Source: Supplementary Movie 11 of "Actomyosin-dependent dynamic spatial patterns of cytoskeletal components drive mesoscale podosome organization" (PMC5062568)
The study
The authors film fluorescent cytoskeletal proteins in podosomes (micron-sized adhesive structures with an F-actin core, grouped in clusters) of human monocyte-derived dendritic cells, and map local movement of the signal by time-window image correlation (twSTICS).

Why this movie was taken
To look at existing clusters on a patterned surface, a glass coverslip scratched with abrasive paper. Cells express LifeAct-GFP, which labels F-actin; no drug is mentioned. Confocal imaging, one frame every 15 s, 37°C. Right: LifeAct-GFP in grey, moving average of 10 frames (2.5 min). Left: twSTICS arrows over the image; direction shows flow of the fluorescent pattern (not actin polymerization rate), size and colour show speed, blue 0 to red 0.50 µm/min. The meaning of white arrows is not stated. Two cells are shown one after the other, labelled Cell 1 and Cell 2; the clock, in minutes, probably restarts for Cell 2. Scale bar 10 µm.

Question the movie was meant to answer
How do podosome clusters and their F-actin signal behave over time on a scratched surface, and how are the flow arrows arranged?

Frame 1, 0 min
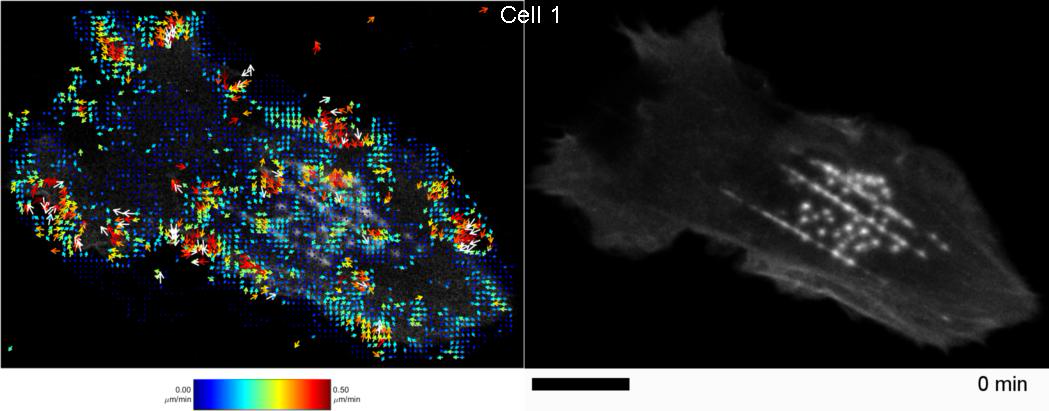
This human dendritic cell holds onto the glass with podosomes, each an actin core that pushes against the substrate, ringed by integrins and adaptor proteins such as vinculin and talin. In other work, Arp2/3 lies in the branched centre of the core, while myosin IIA crosslinks filaments that link neighbouring podosomes (PMC6858452), and their oscillations are coordinated in waves across a cluster (PMC10202956), so a cluster may act as one unit that probes surface topography. The scratches test whether surface relief organises that unit and whether F-actin movement follows it.

The cell is already well spread, and its cluster sits in one half of the cell body. LifeAct marks dozens of bright cores, and many lie in several roughly parallel rows, some so close together that they merge into lines, with scattered cores between them. The rows probably follow scratches, which are not visible here. In another cell of this study, filmed with transmitted light, rows run along visible scratches, and scratched glass is known to align dendritic-cell podosomes (PMC6113363).

F-actin moves fastest in patches along the ragged, probably ruffling margin. The podosome-free interior of the other half is mostly slow, though its dim, sparse actin gives the correlation little pattern to track. Within the cluster, flow is mixed, with a few fast patches and no obvious common direction yet. The 2.5 min averaging would hide faster flickering of individual cores.

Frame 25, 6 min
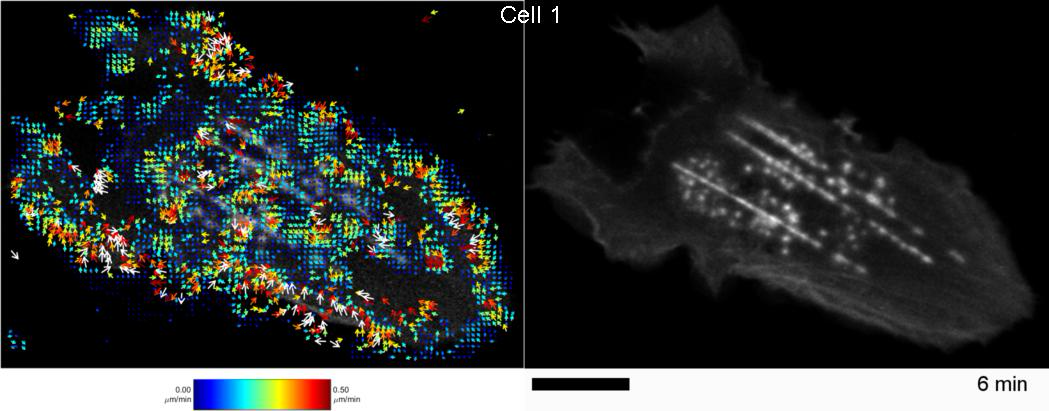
The podosome cluster is expanding into the half of the cell that had none, and it advances along its existing rows. The lowest row lengthens by roughly 6 µm on its own line, about 4 µm of it in the first 2.5 min, then brightens into a nearly continuous actin strip. The upper rows extend at least as far in the same direction, more steadily. Only later do scattered cores appear around the new end, while the dense group between the upper rows thins out. Cores mostly stay put along each row while new ones appear at one end and others fade, so this is assembly and loss rather than podosomes sliding together. The rows hold their lines to within about half a micron and keep their angle, which strengthens the idea that they sit on scratches, probably because the relief favours local integrin engagement and Arp2/3-driven core assembly.

The cell edge does not lead this advance: the dim sheet ahead of the rows withdraws a little, opening a concave bay with a faint actin rim.

Measurable flow now surrounds the new cores in this formerly slow region, though cores appearing and vanishing could produce some of those arrows. The rows stay mostly slow, and the faster arrows on and close to them lean modestly along the row axis. Fast, often inward flow persists along the lower margin, consistent with ruffling or local retraction.

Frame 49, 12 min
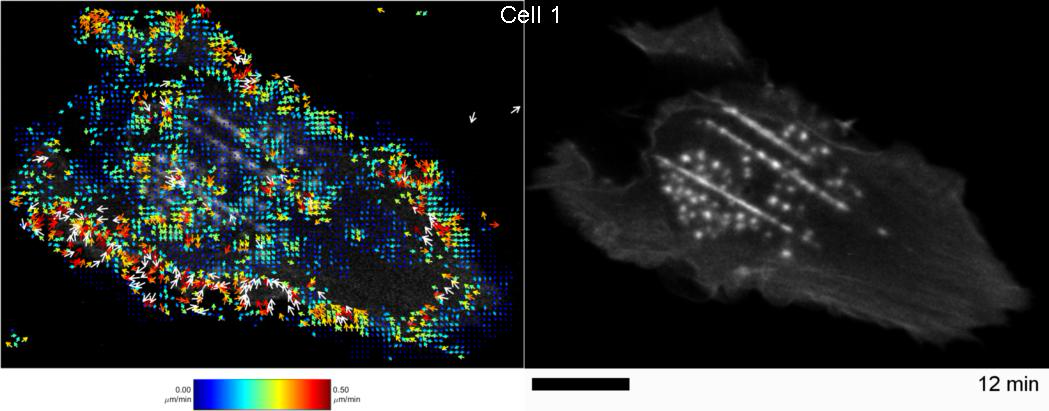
The cluster keeps relocating in the same direction, and disassembly at the rear now exceeds growth at the front. At the leading ends the three rows extend only about 2-3 µm, each along its own line, and scattered cores spread beside the lowest row. At the trailing ends all three rows lose several µm, their outer cores fading one after another and leaving one isolated core on the middle row's line. Cores that vanish in place support turnover rather than sliding of whole rows, and the unchanged angles fit a fixed template such as scratches.

The trailing half is becoming podosome-free, and its interior flow is mostly slow again. Its margin draws in slightly, with many fast arrows pointing inward, consistent with actomyosin-driven rear retraction or retrograde flow. In front of the rows the concave bay widens further, and the actin rim along it, faint at 6 min, becomes a continuous arc by 12 min. That arc is therefore more likely a contractile concave edge left by a withdrawing sheet than a new protrusion. The podosomes are advancing toward an edge that retreats, so the rows, rather than a protruding front, seem to set their path. Flow on the rows is slower than at the margin, and its faster arrows lean modestly along the row axis.

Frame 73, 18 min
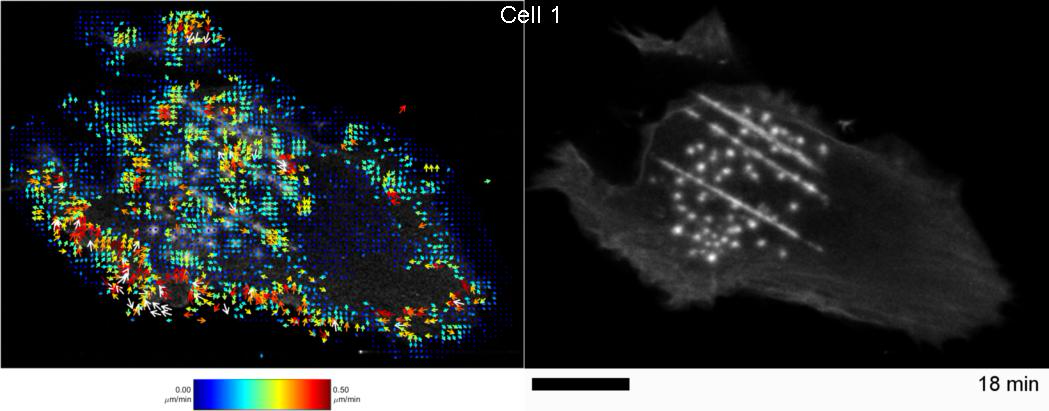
The podosome rows no longer act together: the two upper rows keep advancing while the lower one turns back. The upper rows add another 2.5-3 µm at their leading ends, on their own lines. The lower row gives up about 1.5 µm at its leading end around 15-16 min and mostly recovers it, and it grows about 3 µm back toward the trailing half. The middle row loses its outer cores, including the isolated one. Scattered cores thin out beside the leading part of the lower row, while more occupy the gap up to the middle row and others gather farther out toward the lower margin. The row lines and angle persist as free cores change, so the scratches probably set where row cores form, while nearby cores turn over more freely.

The bay ahead of the rows stays open behind its sharp actin rim, beside a sheet that narrows toward a pointed extension, and the opposite tip of the cell draws in by between 1 and 2 µm. The cell is therefore shrinking at both ends rather than protruding after its podosomes. Flow along the lower margin stays fast through about 16 min, often obliquely inward, then eases, perhaps as a bout of ruffling or retraction subsides. Within the cluster, fast patches come and go; the arrows on the rows still lean along the row axis, while those among free cores have no preferred axis.

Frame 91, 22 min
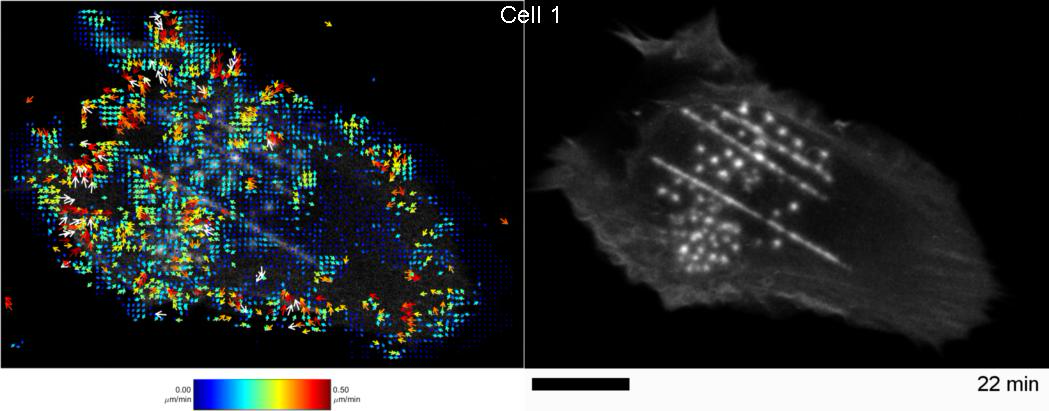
The cell is now spreading a thin actin-rich sheet beyond the leading ends of the rows, refilling the concave bay by about 40 µm², mostly after 20 min. The curved actin rim fades, and from about 21 min fast flow points mostly outward along the new edge. The far end of the cell draws in by about 1 µm. Protrusion here follows the arrival of the podosome rows instead of leading it, perhaps because the rows anchor the cell on that side.

The lower row steadily adds another 3 µm toward the trailing half, on its own line. A fast flow patch sits at its growing tip around 20-21 min, probably reflecting new core assembly, while the established strip stays slow. The top row loses some actin at its leading end, gains 2-3 µm at its trailing end and becomes beaded as the middle row fills in. Free cores resolve into two groups on either side of the lower row. Each row therefore seems to gain and lose cores independently, on a fixed, probably scratch-defined line.

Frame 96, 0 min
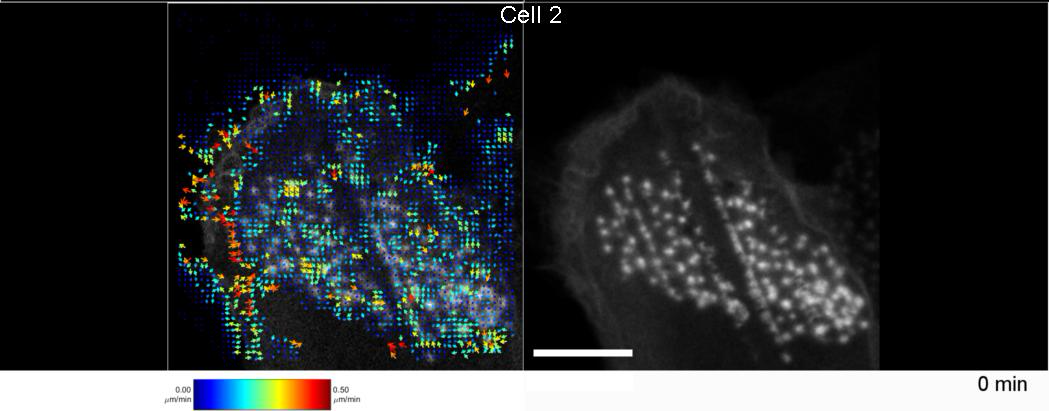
This is a different dendritic cell, so nothing here continues from Cell 1. Its podosomes form a larger, denser cluster of well over 100 cores, but it shows the same kind of order: one long row runs about 20 µm through the cluster, and a shorter, roughly parallel row lies among the cores to one side. A second cell with rows supports scratch guidance, though the scratches remain unseen.

Unlike Cell 1, this cell leaves a nearly core-free corridor about 3 µm wide beside the long row, with smaller cores lining its other side. The corridor may be a groove whose edges favour podosome assembly while its floor is poorly engaged. Free cores fill both flanks and crowd together at one end.

A broad actin band, probably a ruffling lamella, curves around the cluster. The fastest flow lies along one side of it, pointing partly inward, as in retrograde flow. Flow among the cores is slower and mixed, without clear alignment to the rows.

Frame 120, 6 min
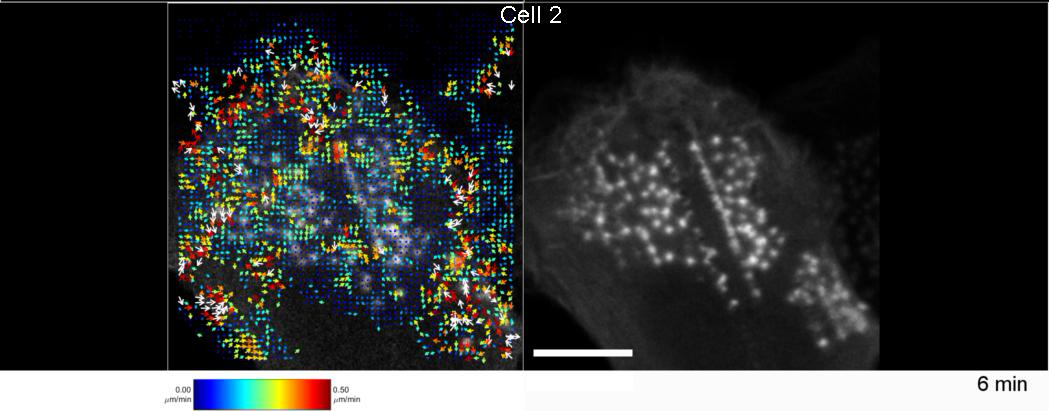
The podosome cluster is splitting in two. From about 3 min, cores disappear between the main cluster and the crowded end group, opening a gap several µm wide. By 6 min that group is dimmer and surrounded by fast, disordered flow, probably reflecting core loss or local retraction. Core assembly instead favours the side toward the broad lamella, where new cores fill in beside the far end of the long row.

The long row shifts the same way on an unchanged line: its end near the lamella fills into a nearly continuous strip, while its opposite end loses about 5 µm. The neighbouring corridor stays core-free, supporting a fixed surface feature. The shorter row loses its trailing cores by 4-5 min and becomes hard to pick out among free cores, but cores stay on its line and new ones appear on it nearer the lamella. It too is therefore probably held by a scratch, more weakly.

The actin band opens into a wider, wrinkled sheet by about 2 min as that margin spreads outward. Fast flow there strengthens later, often inward, consistent with ruffling and retrograde flow. Flow on the long row also picks up, and by 6 min the row is no slower than the cores around it.

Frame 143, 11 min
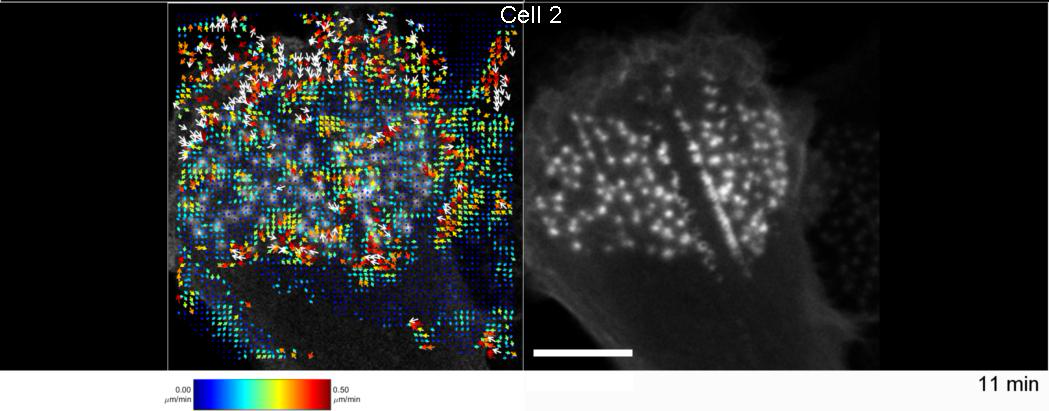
The split was only a step toward losing the end group: its podosomes almost all vanish in place between 6 and 7 min, leaving a few faint cores that are gone by 8 min. That flank then draws in, so adhesion is probably lost there before actomyosin retracts the edge.

Assembly now favours the flank nearer the lamella. That margin bulges outward, and from about 9 min small new cores fill the space behind it, forming an arc near the edge by 11 min. This fits podosomes following new protrusion. Some of them fall into files on the same lines that the lost end group had occupied, now 10-15 µm nearer the lamella, as expected if long scratches cross the whole cell.

The long row does not extend again at its trailing end: its outermost cores go by 7-8 min, while the gaps just inside them fill into a continuous strip on the same line as the lamella end becomes beaded. Across the still-empty corridor the shorter row becomes distinct again from about 7 min, on its original line but nearer the lamella. Flow in the lamella becomes fast and mostly inward by 11 min, as in retrograde flow, while the cluster interior stays mixed. A fast patch at the long row's trailing tip accompanies the fading of its last cores, so it probably reflects core loss rather than transport along the row.

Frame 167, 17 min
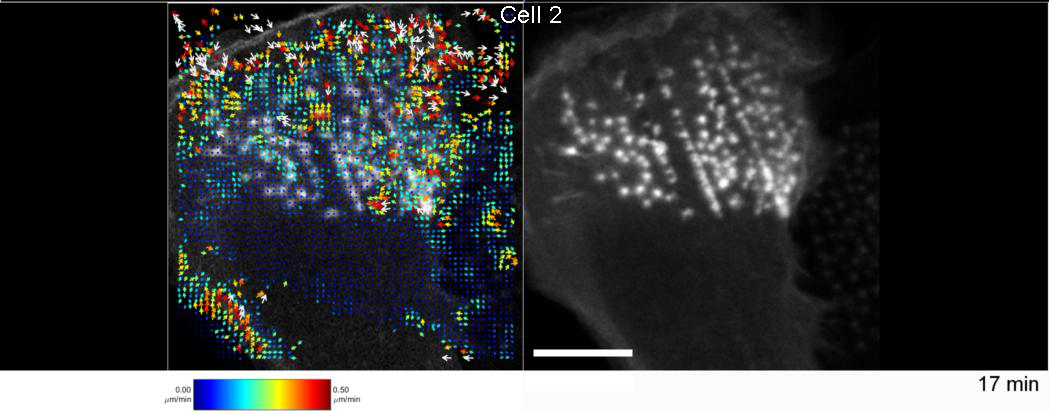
The podosome cluster is moving as a whole toward the spreading lamella, by losing cores at the rear and adding them in front. The long row sheds about 6-7 µm from its trailing end in steps, mostly by 13 min and again around 16 min, and turns beaded but stays on its line. Cores across the corridor thin out, while the opposite flank fills forward and a second, parallel beaded row emerges there by 16-17 min. The corridor stays empty as cores on both sides turn over, strengthening the case for fixed scratch guidance.

From about 14 min the lamella shows actin rings 2-3 µm across, probably macropinocytic cups, which fade by 17 min as its margin spreads smoothly outward. The trailing flank draws in. Actin condenses where that flank meets the cluster, around the trailing end of a line on which cores had just assembled, so dense local assembly explains it at least as well as podosomes crowding under contraction. The vacated interior is slow. Flow around the remaining cores is mixed; a fast patch at the long row's trailing end at about 15-16 min accompanies core loss there.

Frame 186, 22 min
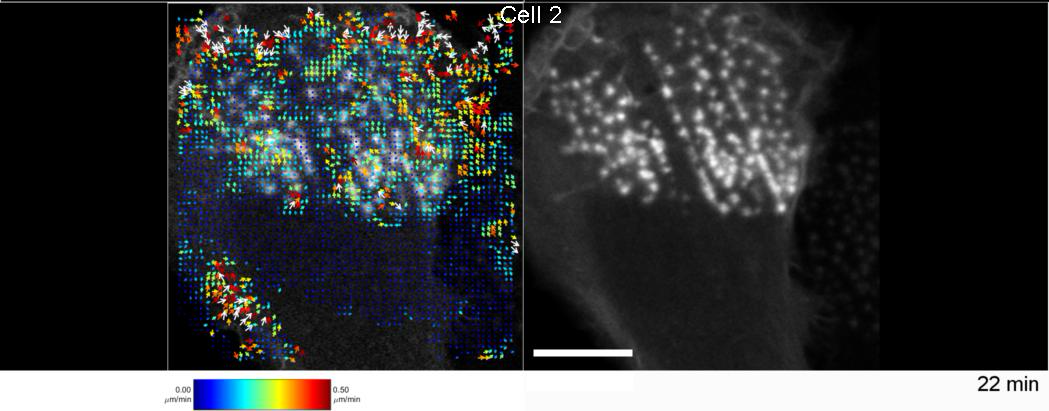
The podosome cluster has stopped retreating at its rear and now mainly gains ground toward the lamella. The trailing ends of the two main rows hold almost the same position, while the long row gains beaded cores at the lamella end, reaching about 3 µm farther along its original line. The corridor beside it stays empty as cores line more of its length, further support for a fixed surface feature.

The condensed actin at the trailing corner resolves by about 19 min into strips, one of which lies along the second row's line by 22 min, as expected if cores had been assembling on a scratch there.

The lamella spreads out of view, then folds into ruffles beside the far flank by 22 min. Its fast flow eases around 20-21 min, while moderate, mixed flow becomes widespread among the cores, probably reflecting turnover and small shifts. The strips themselves stay mostly slow, so in this cell ordered rows do not carry strong flow along their length.

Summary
Human dendritic cells hold the substrate with podosomes, whose F-actin cores assemble and disassemble within minutes, so a cluster can relocate by turnover while its attachment lines stay put. In Cell 1, the cluster advanced into a core-free half of the cell from 0 to 12 min, although the sheet ahead of it was withdrawing. Rows extended at one end and lost cores at the other, without changing line or angle. From 12 min the rows behaved independently, the upper two still advancing while the lower one grew backward, and a thin sheet refilled the bay ahead of them only after about 20 min.

Cell 2's larger cluster lost its crowded end group in place by 8 min. New cores then filled in behind the spreading lamella (9-11 min), partly on the lines the lost group had used. The rear shed cores (11-17 min), and gains continued toward the lamella until 22 min. Free cores came and went around a persistent long row and an empty corridor. In other work, Arp2/3 lies in the core and myosin IIA crosslinks the filaments between cores (PMC6858452); neither was labelled here, so contraction and adhesion loss are inferred.

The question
Largely answered for position, partly for flow. Podosomes align in straight, parallel rows in both cells, and the rows keep their lines (to about half a micron) while the cores on them turn over. Scratches are not visible here, but companion movies support scratch guidance: rows run along scratches seen in transmitted light, a cluster on smooth glass shows no such rows, and Cell 1's three rows re-form with the same spacing after nocodazole treatment and washout. Scratches also align podosomes in fixed dendritic cells (PMC6113363).

Flow arrows are fastest at ruffling margins, often pointing inward (Cell 1 at 12 min, Cell 2 at 11 min), and slower among cores. In Cell 1, arrows within about 1 µm of a row lean modestly along its axis, while those farther away have no preferred axis; in Cell 2 the bias is weaker. This is not proof of transport along scratches, because a straight bright line stretches the correlation along itself and cores added or lost at a row's end mimic flow. Averaging over 2.5 min also hides quick fluctuations.

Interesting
First, Cell 2's lines outlast the podosomes on them: cores reappear on the end group's lines 10-15 µm away, and a corridor about 3 µm wide beside the long row stays nearly free of cores. The corridor may be a groove whose edges favour podosomes and whose floor is out of reach. I am confident of the fixed lines and moderately so of the groove; reflection imaging or atomic force microscopy of the same site, plus confocal z-stacks to exclude out-of-focus cores, would test it.

Second, Cell 1's rows lengthen by core addition at their tips, sometimes in opposite directions at different times. An existing core may promote a neighbour along an edge; closely packed cores on scratches are joined by actin bundles in electron micrographs (PMC6113363). This is tentative; faster unaveraged imaging with vinculin and myosin IIA labels, with and without blebbistatin, could separate addition from flow.

Third, Cell 2's end group disappears at 6-8 min before that flank draws in. Podosome loss may release the edge for retraction. The order is fairly clear, but it is one event and the cause is uncertain; locally triggering podosome loss, for example by optogenetic RhoA activation, while tracking edge and adhesion markers would test it.

